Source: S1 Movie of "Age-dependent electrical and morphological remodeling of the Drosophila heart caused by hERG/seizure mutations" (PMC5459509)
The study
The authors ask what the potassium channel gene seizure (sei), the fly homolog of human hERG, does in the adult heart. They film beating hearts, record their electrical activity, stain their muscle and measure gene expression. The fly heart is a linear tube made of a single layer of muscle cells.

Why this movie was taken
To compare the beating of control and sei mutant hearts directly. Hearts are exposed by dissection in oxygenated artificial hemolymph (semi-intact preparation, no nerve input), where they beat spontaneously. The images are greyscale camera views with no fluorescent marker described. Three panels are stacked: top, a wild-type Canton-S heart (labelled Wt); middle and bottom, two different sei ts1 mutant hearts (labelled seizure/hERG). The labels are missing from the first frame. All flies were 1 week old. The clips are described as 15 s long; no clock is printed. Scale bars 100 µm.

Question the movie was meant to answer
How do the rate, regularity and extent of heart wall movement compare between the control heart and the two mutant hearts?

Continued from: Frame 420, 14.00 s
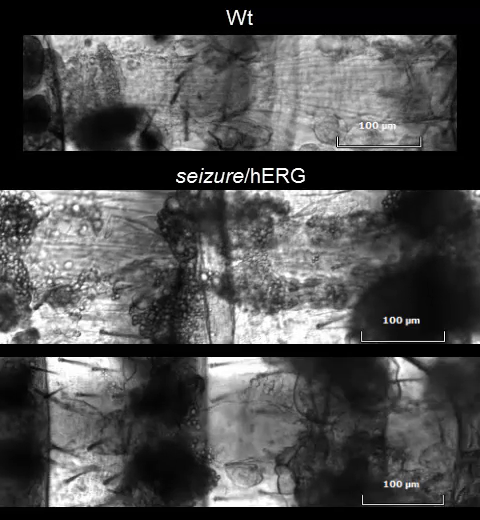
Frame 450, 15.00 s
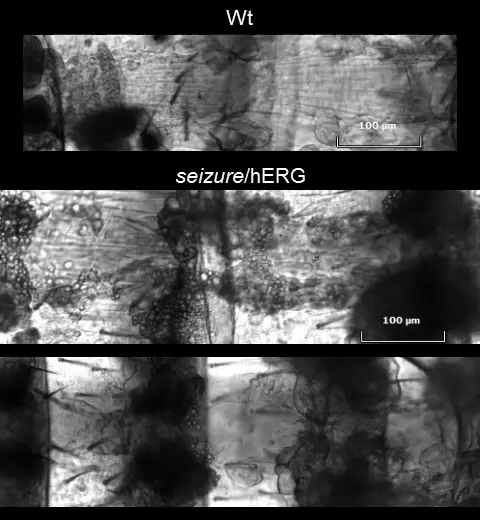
The first mutant heart escapes its second arrest with one brief beat, then falls quiet again. It starts near 14.2 s; at 14.33 s its clear stretch is sharply outlined with the fat body parted around it, and the neighbouring segment is drawn in and folded. By 14.50 s the stretch has largely closed, and both segments rest through 15.00 s. This beat follows the last by about 2.2 s, so the rhythm is now slow and irregular, yet each beat remains as large and brisk as the first. That still favours failed pacemaking or conduction over weak muscle; a role for reduced sei current is inference.

The control rests to about 14.50 s, is contracted with its nephrocytes uncovered at 14.67 s, and has refilled by about 14.9 s, a short systole with full recovery.

The second mutant does not beat, ending the clip almost 5 s after its last event, the longest standstill of the three hearts. Its sudden softening in the final frame is a compression effect, not relaxation.

Across the clip the control beats 17 times, the first mutant 10 and the second 9. Pauses separate both mutants from the control better than beat vigour does in the first; the second's wall moves little, but it is partly hidden.

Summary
The fly heart is a self-exciting muscle tube. Calcium entry contracts its wall; repolarization, partly through potassium channels such as Sei, and calcium removal should let it relax and refill. Only wall motion is visible here.

The control starts contracted at 0.00 s, then beats 17 times, every 0.7 to 1 s (mean about 0.87 s). It relaxes promptly each time and is largely or fully open at 2.37, 5.14, 8.79 and 15.00 s.

The first mutant beats 10 times. Its early cycles are about 0.9 to 1.2 s, with a 1.6 s cycle ending at 3.94 s. Cycles lengthen to 1.3 to 1.5 s by 8.79 s, then it pauses for about 3.2 s, restarts by 12.09 s and beats next near 14.2 s. Its visible neighbouring segment stays broad during pauses, suggesting diastole rather than sustained contraction.

The second mutant has nine brief, small events, every 1 to 1.3 s from about 0.75 to 10.02 s, including 5.14 s. It then stands still for almost 5 s, to the end.

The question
Largely yes for rate and regularity in these three hearts. The control beats fastest (about 1.1 per second). The mutants beat at about 0.6 to 0.7 per second overall, though their shortest cycles overlap the control's longest. Cycle length varies by about 9% in the control and nearly 50% in the first mutant. The second mutant is as regular as the control until 10 s, then stops.

Extent is only partly answered. The control margins move in by several micrometres each side. The first mutant moves at least as much, its clear stretch first opening and its neighbour folding inward at 2.37 and 5.14 s. Its segments stay narrowed for 0.1 to 0.2 s per beat, like the control, so contraction is not visibly prolonged. The second mutant's margins sharpen at 5.14 and 8.79 s with little displacement, mainly an outward bulge at one end. Obscuring tissue and unmatched regions prevent a fair comparison, and three hearts cannot establish a genotype effect.

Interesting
1. Both mutants stop for seconds, and the first mutant's pauses look diastolic, although weak repolarization might be expected to prolong systole. Pacemaking or conduction may fail; preparation decline is an alternative. Moderately sure of the relaxed state in the first, unsure of cause. Record voltage and wall motion together, pace the heart during pauses, and test a sei rescue.

2. In the first mutant the visible neighbour stirs, the clear stretch opens (2.31, 5.04 and 7.32 s), the neighbour folds, and the stretch closes last (from 5.14 s). Hemolymph pushed from beyond the neighbour probably fills both ahead of a contraction wave. The order is the same in all beats; the mechanism is a guess. The control's wave instead appears to switch direction between the beats near 3.1 and 4.0 s, as insect hearts can [PMC2944847]. Test with tracer beads and calcium imaging along the whole tube.

3. The second mutant's larger stretch bulges at one end within a frame (4.08, 5.14, 8.79 s), then recovers over several tenths of a second. This looks more like passive distension by a hidden contracting region than contraction of the stretch itself, but slow muscle relaxation is not excluded. Low to moderate confidence. Combine calcium imaging with cross-sectional imaging of the lumen, such as optical coherence tomography.

